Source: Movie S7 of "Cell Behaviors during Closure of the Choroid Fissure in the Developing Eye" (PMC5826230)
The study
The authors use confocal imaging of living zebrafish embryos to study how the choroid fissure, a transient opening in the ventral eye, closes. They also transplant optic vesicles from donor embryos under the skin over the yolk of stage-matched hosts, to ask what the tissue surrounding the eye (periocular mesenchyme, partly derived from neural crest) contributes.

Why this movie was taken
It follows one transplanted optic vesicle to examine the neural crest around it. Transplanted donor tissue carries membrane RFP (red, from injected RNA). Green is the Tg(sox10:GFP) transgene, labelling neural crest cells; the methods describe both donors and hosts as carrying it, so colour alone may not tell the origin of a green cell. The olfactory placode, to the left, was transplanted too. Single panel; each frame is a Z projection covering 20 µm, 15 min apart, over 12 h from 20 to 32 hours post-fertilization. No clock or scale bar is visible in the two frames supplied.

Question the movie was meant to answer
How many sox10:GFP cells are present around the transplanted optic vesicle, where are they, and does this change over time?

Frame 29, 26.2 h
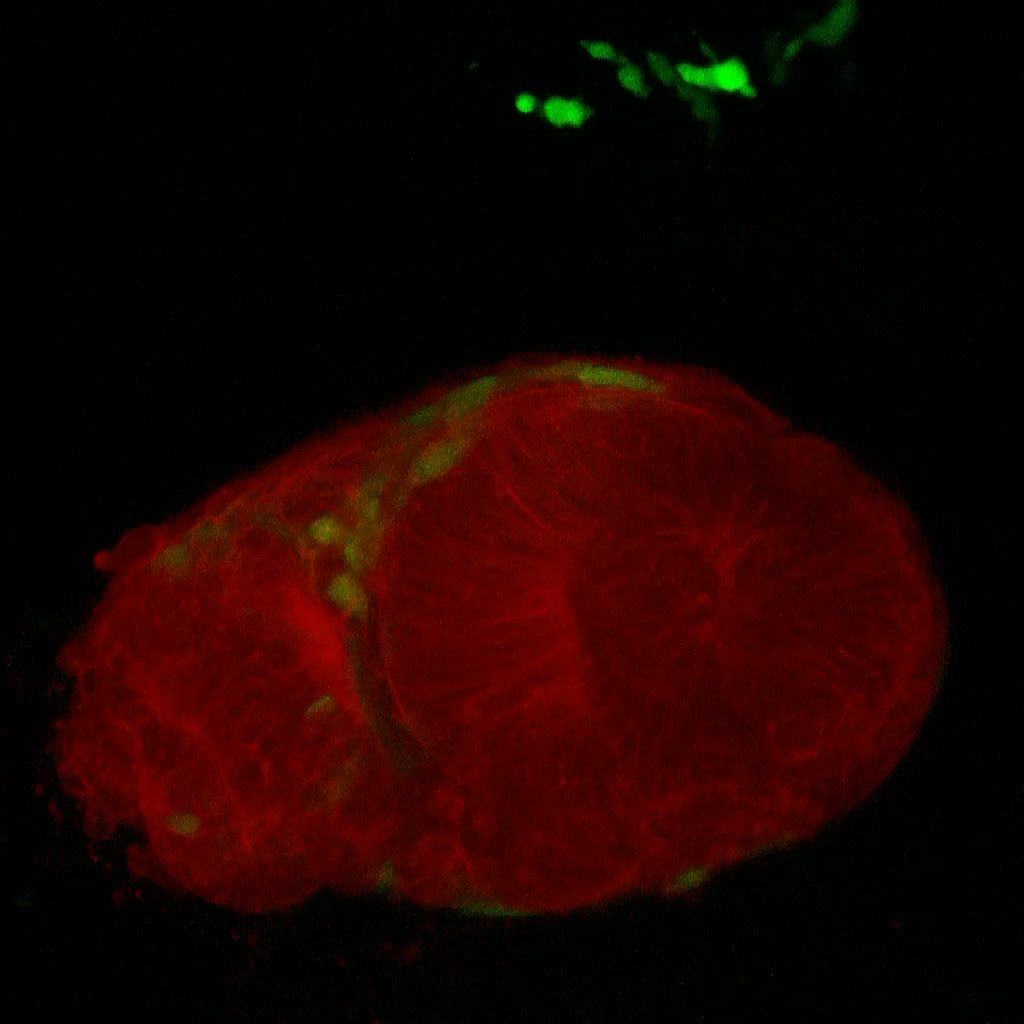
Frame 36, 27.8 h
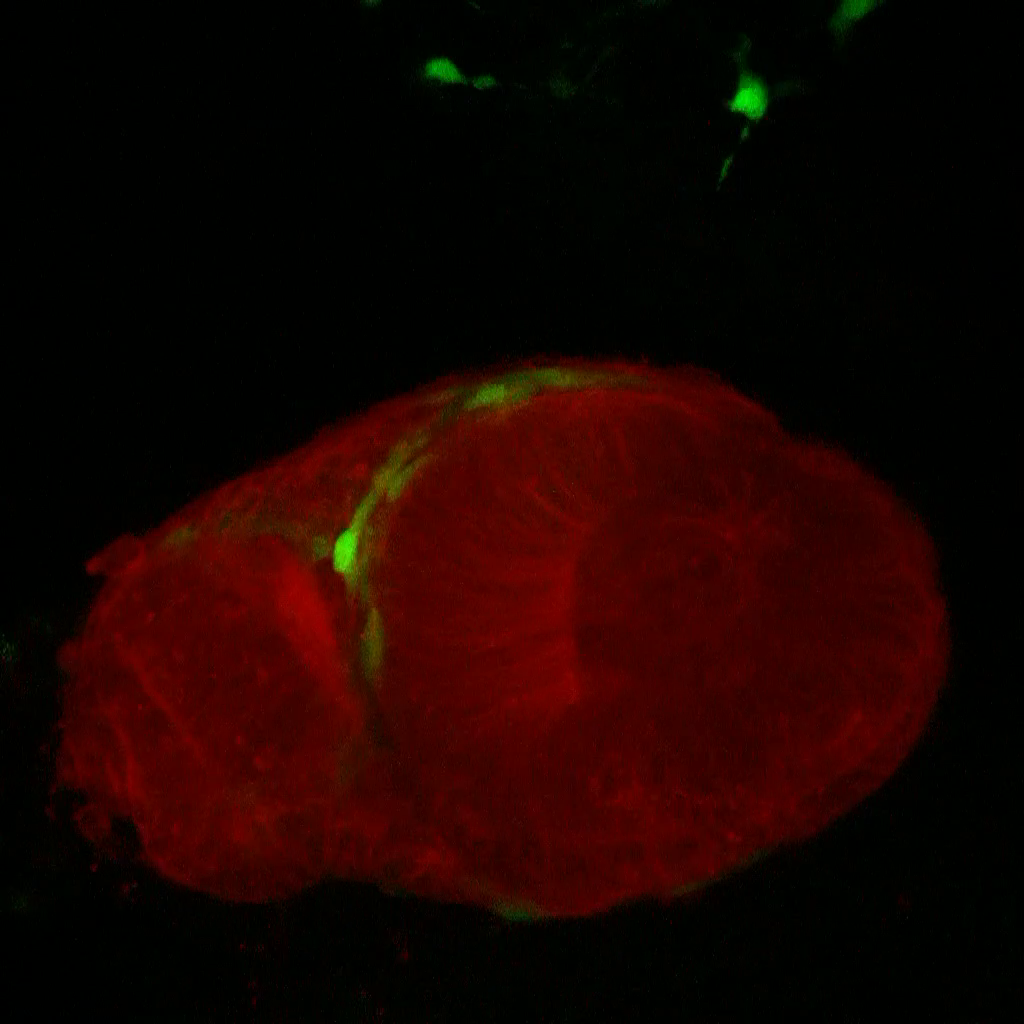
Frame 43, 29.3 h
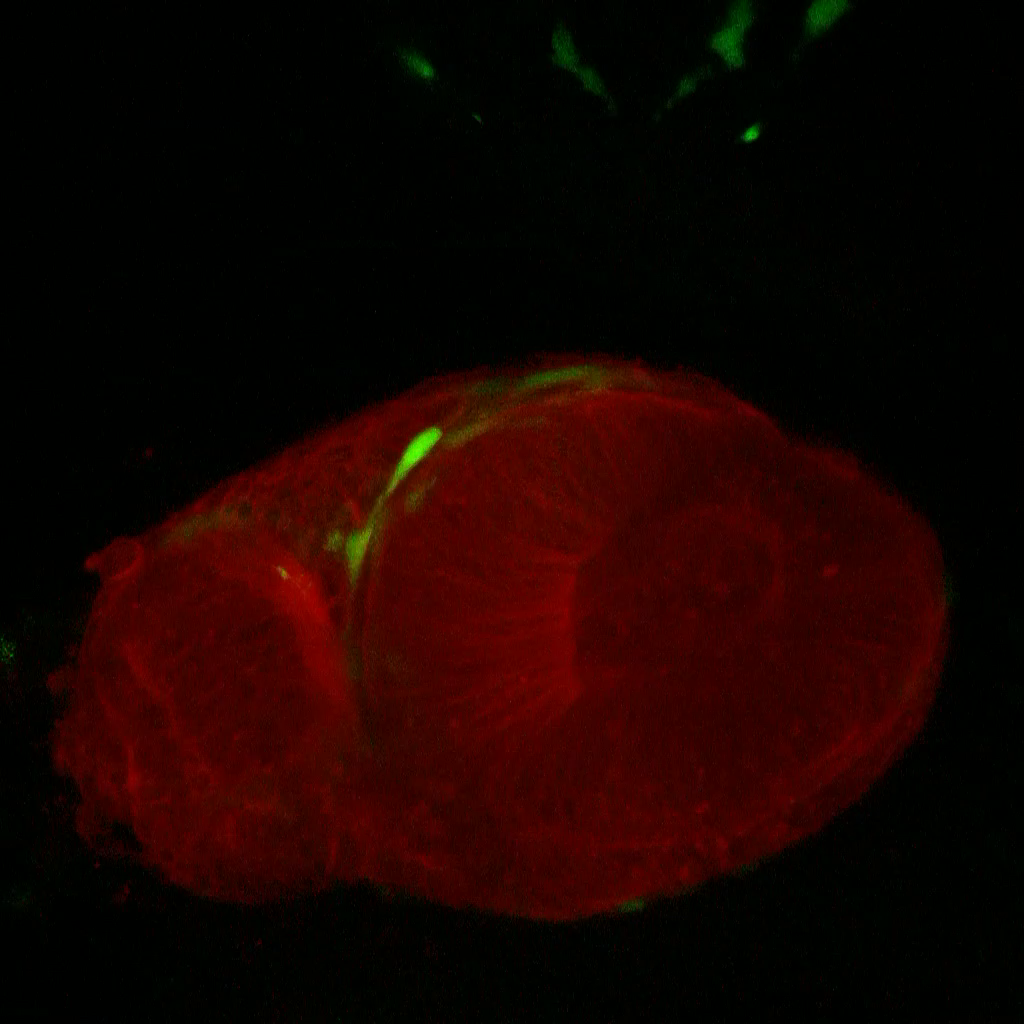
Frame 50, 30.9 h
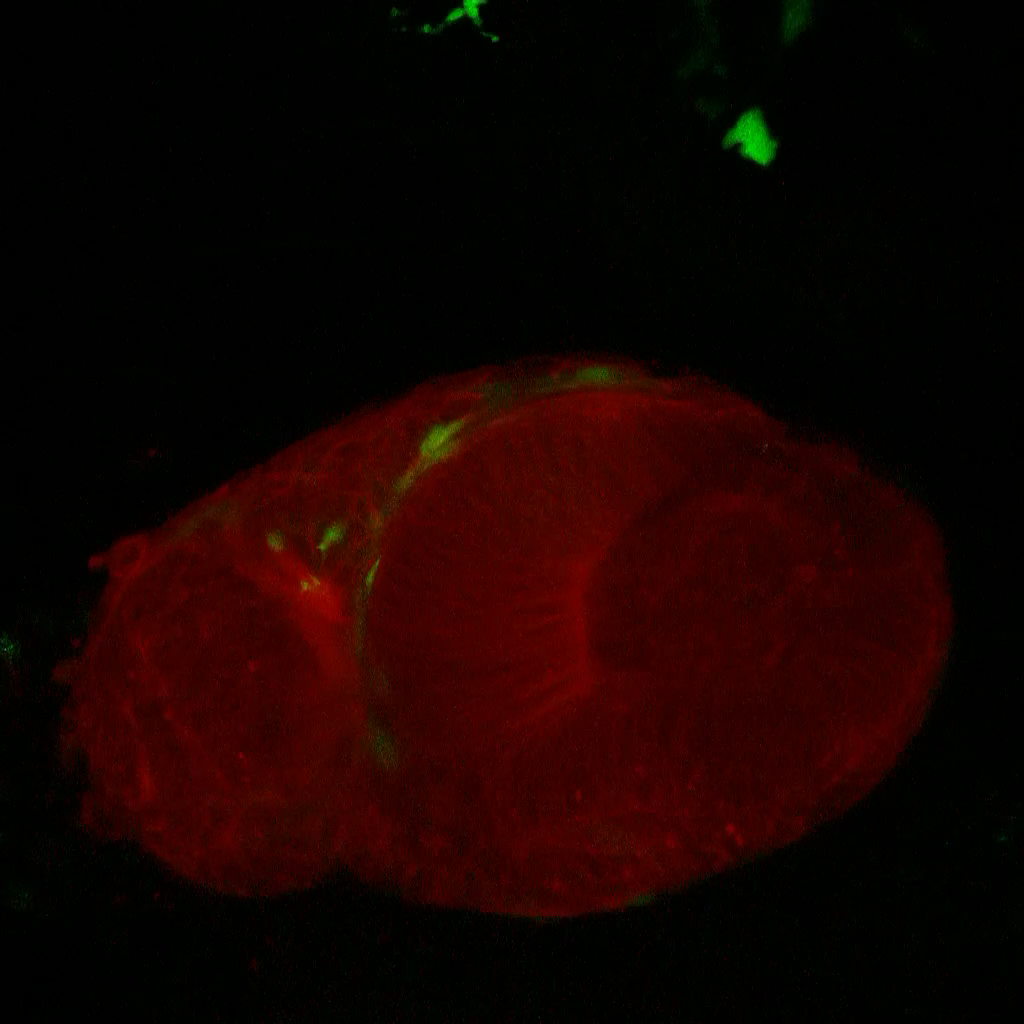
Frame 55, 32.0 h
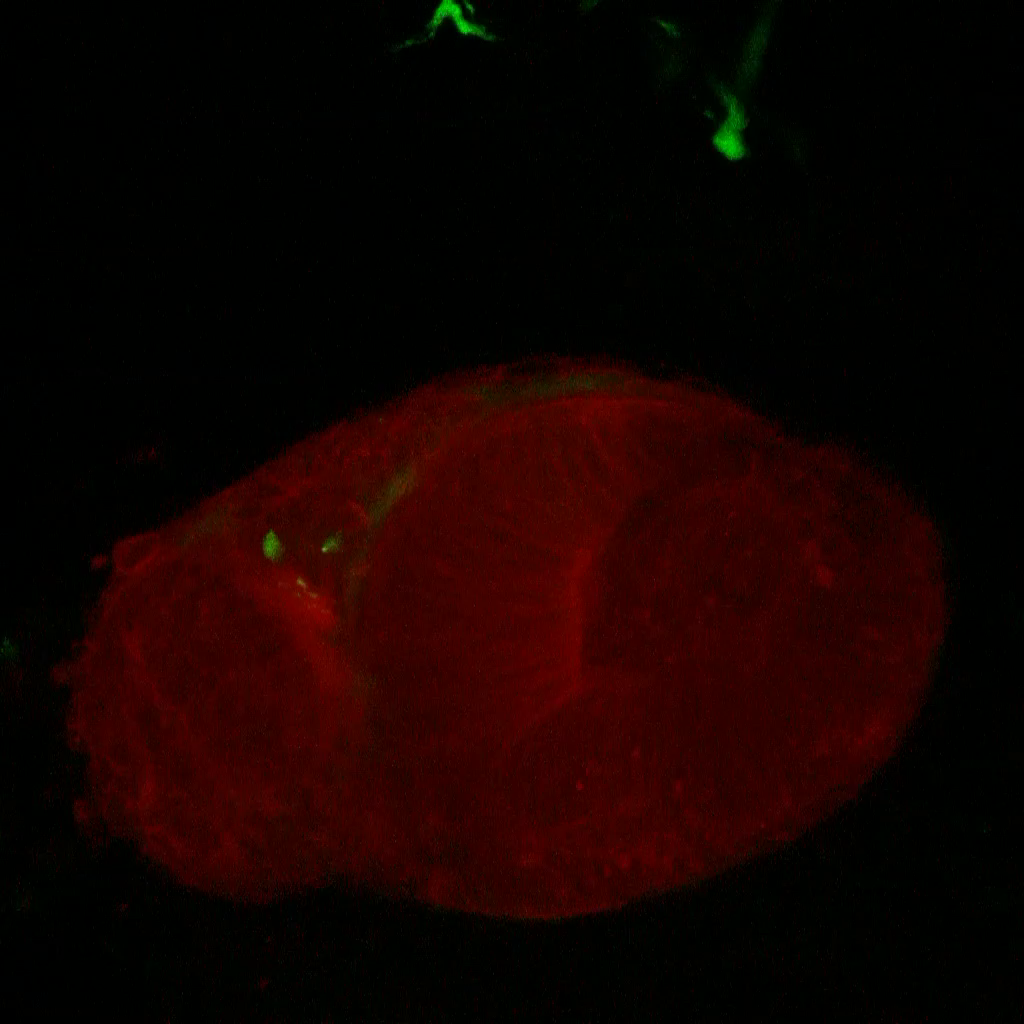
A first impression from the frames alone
A fine GFP-positive speckled or filamentous structure appears late inside the RFP-dense placodal band and persists. Seen: a faint thin line lies along the upper part of the RFP-dense band by about 28.9 h. By 29.3 h it is a cluster of bright specks and short strands positive in both channels, and it stays in nearly the same place to 32.0 h while most other GFP in the graft moves or fades. The notes do not mention it. Its texture is much finer than a crest cell body. Established elsewhere: olfactory neurons extend axons at about these stages, and some olfactory cells are reported to carry sox10:GFP. Inference: it could be GFP-positive neurites or dendrites, fine processes of a crest-derived ensheathing cell, or engulfed debris. Autofluorescence or bleed-through from the RFP band is the main artefact to exclude.

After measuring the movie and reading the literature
Green nerve-like strands inside a transplanted fish nose
In one transplanted piece of fish nose and eye, a fine green strand appears inside a membrane-rich band of the nose rudiment and over about four hours changes from a line to a small tangle and back; it may be a nerve fibre of an olfactory neuron, but nothing in the movie proves that.

What the strand is cannot be settled from this file. Single slices, a blank channel, a neuronal marker and a graft without sox10:GFP are all unavailable, and the one lineage test that could be run failed: the process of a candidate parent cell fades at frames 34-36, some 30 px from where the strand appears.

The structure itself is real: one structure, in one of two graft movies. It lies in a fibrous, RFP-rich band on the eye-facing edge of the transplanted olfactory placode. Nothing is detected at frame 36, a faint line at 38-39, a beaded line with an end dot at 40-41, and bright loops and strands from 43. From frame 41 its area exceeds all 24 windows elsewhere in the graft at each of the five frames tested; at frame 38 it does not. It is a few pixels wide against about twenty for most cell bodies, and it stretches out again at 53-54. So 'persists' is right, and 'static specks' would be wrong.

It is not leakage from the band, which was brighter earlier with almost no green. Two measurements cut against a simple GFP fibre. Local red is raised above every shifted mask in 8 of 13 frames, which colour coding may partly explain but autofluorescent or engulfed material would too. And the jump in brightness at frame 43 coincides with a small dip in red-pattern correlation, so a slight focal shift may contribute.

My best guess, about one in two, is a sox10:GFP neurite. Intact zebrafish have such olfactory neurons making axons at these ages; their crest or placodal origin is disputed, so green in the nose should not be counted automatically as crest. One green cell in this graft does move from the cleft into the placode, trailing a process to the rim, as in retrograde extension. Protrusions from rim cells, debris and autofluorescence remain open.

The paper does not mention the structure. Figure S1H seems to print this graft, flipped, with a few unlabelled specks on the band (by eye). Figures 3L and 3M show green patches in tissue beside the eye but no recognisable strand. S8 shows none.

The nearest paper opened is Saxena 2013; stalled olfactory axons are known after basement-membrane loss. What would be new is only the setting: such a fibre in a nose rudiment without a brain (no report found). Whether the missing brain causes the coiling is untested. A lead only.

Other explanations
1. Fine protrusions of a crest or ensheathing-type cell at the rim, about 0.18. For: bright GFP cells just above; at f38-41 and f49-50 one points a short process at the band. Against: no continuous connection; the f40-41 line extends well left of that cell.
2. Cell debris or a fragmenting GFP cell in a phagocyte, about 0.15. For: abrupt brightening at f43, clumped form, red excess. Against: begins as a thin line and re-extends at f53-54.
3. Autofluorescent or reflective material, about 0.1. For: red excess above all shifted masks in 8 of 13 frames. Against: other red specks lack green; it changes shape. No blank channel.
4. Bleed-through from the band, under 0.02: brighter band earlier gives no green.
5. Apical tufts, cilia or dendrite tips at a pit lumen, about 0.05: graft orientation uncertain.
A focal shift could alter when any of these becomes visible.

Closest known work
Nearest: PMC3601810 (Saxena 2013; opened). Same: sox10:eGFP cells enter the nose from about 24 hpf, become teardrop shaped and extend axons toward the bulb. Differs: intact embryo with brain, another sox10 line.
PMC5749950 (Aguillon 2018; opened): sox10:GFP microvillous neurons traced to preplacodal ectoderm, GFP called ectopic expression. Warns against reading GFP in the nose as crest.
PMC5561127 (Breau 2017; opened): soma moves away from an axon tip held at the brain surface. Differs: attached to brain, earlier, ngn1:gfp.
PMC11666240 (laminin gamma1 mutant, 2024; opened): axons stall at the placode edge, growth cones motile but undirected. Differs: basement-membrane loss, brain present.
PMC3215936 and PMC6099236 (crest-derived ensheathing glia; search results only): background for rival 1.
Left as new, if it is an axon: a sox10:GFP fibre in an olfactory placode grafted away from the brain. No such paper was found in three searches.

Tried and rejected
- Bleed-through: rejected.
- Spliced or jumping frames: frames 1-2 near-duplicates, frame 56 black, no jump at f37-43.
- Focus or slab shift: mild dip at 42 to 43 in placode and band, not in the eye; contribution not excluded.
- Red co-label: excess above null in 8 of 13 frames, but confounded by colour coding; donor origin not shown.
- Descent from the ingressing cell's trailing process: not continuous at f34-37.
- Same strand in S8: not found.
- Detection at f38 by area alone: fails against 24 windows; passes from f41.
- A check printed nothing and was replaced by a check, whose f26-35 values (and partly f38-39) include cell edges; a check masks these more strictly but loses f51.
- The earlier wording 'control region four times larger' is corrected to about three times; 'matches cell for cell' is withdrawn as unmeasured.

